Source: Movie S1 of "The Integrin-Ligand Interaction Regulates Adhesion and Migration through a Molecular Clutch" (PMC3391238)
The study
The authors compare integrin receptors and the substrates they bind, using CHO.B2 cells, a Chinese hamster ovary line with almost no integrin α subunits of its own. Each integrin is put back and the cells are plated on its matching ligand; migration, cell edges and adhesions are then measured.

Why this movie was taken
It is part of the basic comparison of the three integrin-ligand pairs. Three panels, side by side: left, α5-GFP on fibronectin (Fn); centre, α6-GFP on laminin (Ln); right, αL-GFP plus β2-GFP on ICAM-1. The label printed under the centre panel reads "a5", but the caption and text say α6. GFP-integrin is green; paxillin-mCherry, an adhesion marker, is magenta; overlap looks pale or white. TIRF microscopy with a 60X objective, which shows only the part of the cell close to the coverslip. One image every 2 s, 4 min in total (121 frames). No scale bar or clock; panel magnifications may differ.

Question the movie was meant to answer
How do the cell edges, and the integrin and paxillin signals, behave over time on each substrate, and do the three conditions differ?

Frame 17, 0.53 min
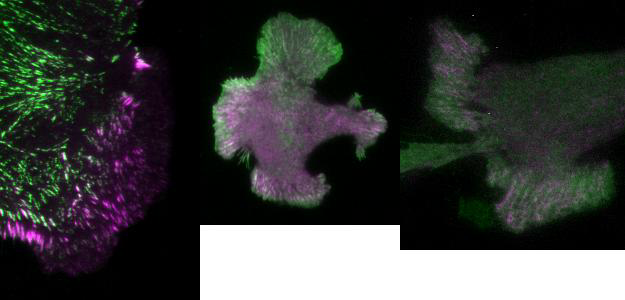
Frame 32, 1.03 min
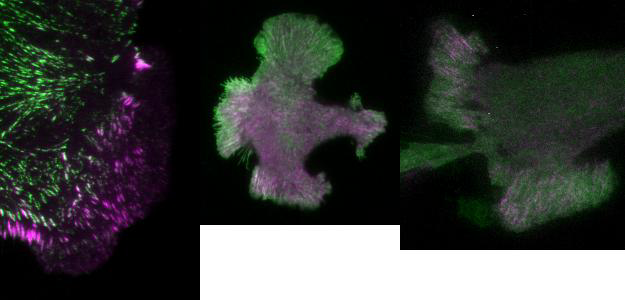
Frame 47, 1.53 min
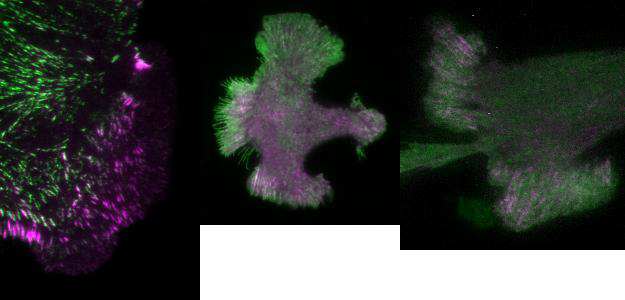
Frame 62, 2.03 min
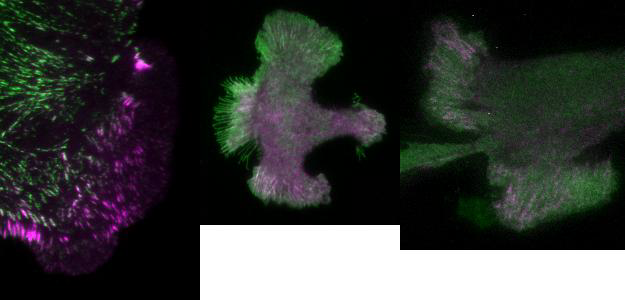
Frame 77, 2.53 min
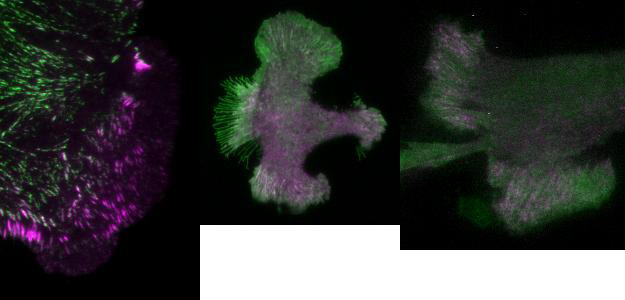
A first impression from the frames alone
Paxillin leaves the rim before the retraction fibres emerge, and the fibres may inherit the earlier striations. Seen: the left rim shifts from mixed to α6-rich and paxillin-poor at about 0.5-0.9 min, before the long spikes are obvious; the smooth rim then resolves into a fairly regular radial array whose orientation follows the radial striations already present in that lobe, and whose tips stay nearly fixed to the end. Inference: loss of the paxillin link could precede withdrawal, while α6 stays bound to laminin along pre-existing contact lines that become the fibres.

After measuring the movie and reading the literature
Paxillin signal retreats ahead of one withdrawing lobe
In one lobe of one hamster cell on laminin, paxillin fades from the outside inwards about 8 to 48 seconds before the cell sheet withdraws from fixed integrin-bright fibres, but a second withdrawing margin of the same cell shows no such lead, so this is not shown to cause withdrawal and may partly reflect thinning of the lobe.

The left lobe of the laminin cell withdraws and leaves a fan of α6-GFP fibres. The first reader saw paxillin leave first and suggested that the fibres inherit earlier striations.

What speaks against a general rule comes first. There is one laminin cell. Of its two withdrawing margins, only the left lobe shows a paxillin lead; at the body margin below it the lag is 0-2 s. The top lobe is paxillin-poor while advancing, and the bottom lobe loses paxillin relative to α6 with a static edge. So paxillin loss is neither sufficient nor always required. The test that would separate mechanisms, a membrane and a cytosol marker, cannot be run here.

In the left lobe the order is real. Between the fibres, paxillin reaches half-fall before α6 by 8 s in the outermost band, growing to 46-48 s inside. The paxillin front moves at 0.21 px/s, the sheet at 0.15 px/s. Further in, α6 rises up to 1.5-fold while paxillin falls. Flat body ratio, small drift and a zero-lag compression null exclude simple artefacts. A null in which the original paxillin-poor rim just moves inward gives 2-19 s, roughly half the lead. The remaining 6-34 s, and the falling ratio at fixed depth, need a change within the lobe. At the rim the lead is marginal, because the rim was already paxillin-poor and most of the drop coincides with first edge movement.

The cause is untested. Adhesion disassembly is one option. Thinning is another: cytosolic paxillin leaves the TIRF field and upper membrane with α6 enters it, giving opposite changes. Fine paxillin texture persisting as its mean falls leans to thinning, but colour compression contaminates it. I favour a mixture.

Inheritance is weak. Early texture correlates with late fibres at zero shift (0.29-0.31, null sd 0.07), but three of four strips fail the peak test, orientations differ by a median of 26 degrees, and fibres are about three times denser than striations. Fibre tips are fixed to within 0.15 px.

The source paper, in the text and the figures opened (2-5, S1, S3-S5), treats protrusion and flux and does not describe this sequence. The nearest paper opened, PMC9106588, already has adhesion disassembly before margin retraction and integrin-held fibres in mitosis. What remains new is a two-colour lag in a single lobe. The decisive test is α6-GFP with membrane and cytosol markers in many withdrawing lobes.

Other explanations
1. Paxillin unlinking triggers withdrawal: order for in 1 of 2 withdrawing margins; against, the body margin and two non-withdrawing lobes. About 15%.
2. Thinning alone: explains the opposite signs and paxillin-poor fibres; untested. About 20%.
3. An existing paxillin-poor rim moving in with the edge: this null reproduces 2-19 s of the 8-48 s lag, so it is a real contributor; alone it leaves 6-34 s and the falling ratio at fixed depth unexplained. About 10% alone. Retrograde flux as carrier: the paper reports equal α6 and paxillin flux on laminin (1.68, 1.64 µm/min), and texture here moved 0-1 px in 10 frames.
4. Artefact (bleaching, drift, display, chroma): body P/G flat, core drift 0.3 px or less, chroma null 0 s. Under 5%.
5. Fibres sampled from general radial texture rather than inherited from striations: not excluded; the strip and orientation tests favour it, the zero-shift correlation goes against it.

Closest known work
Nearest: PMC9106588 (opened, passages): focal adhesions disassemble and shrink, then cell margins retract and mitotic retraction fibres form; it cites work with talin, paxillin and zyxin absent from active-integrin sites on fibres, while its own data find weak kindlin, talin and paxillin-colocalised puncta there. Same: adhesion loss before margin withdrawal, integrin-held fibres. Different: mitosis, fibronectin. Left as new: only a two-colour α6/paxillin lag measured in one non-rounded lobe on laminin.
PMC5674152 (opened, passages): integrin-ligand pairing on migrasomes; paxillin, vinculin and zyxin absent there; cites integrin-containing substrate-attached material without focal adhesion components. Different: migrasomes, no pre-retraction sequence.
PMC3391238 (source, opened): same movie, protrusion flux only.
PMC4910015 (abstract only): caveolin-1 at the proximal end of retraction fibres in mitosis. PMC4167701 (abstract only): filopodia shaft adhesions and lamellipodium retraction.
From memory, not found by search, not opened: work on α5 integrin, paxillin and α-actinin during adhesion disassembly, possibly closer.

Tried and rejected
Drift and fading as cause. Chroma blur as cause (null 0 s). Fixed moving rim as the sole cause (explains about half). Fibre-scale paxillin (abandoned: chroma leakage). One-to-one striation-to-fibre mapping (fails in 3 of 4 strips). Polar unwrapping (fitted origin inside the fan). My first check of the body margin by an edge threshold was noisy; the lag test replaces it. ICAM-1 as a second retraction case. Movie S2.

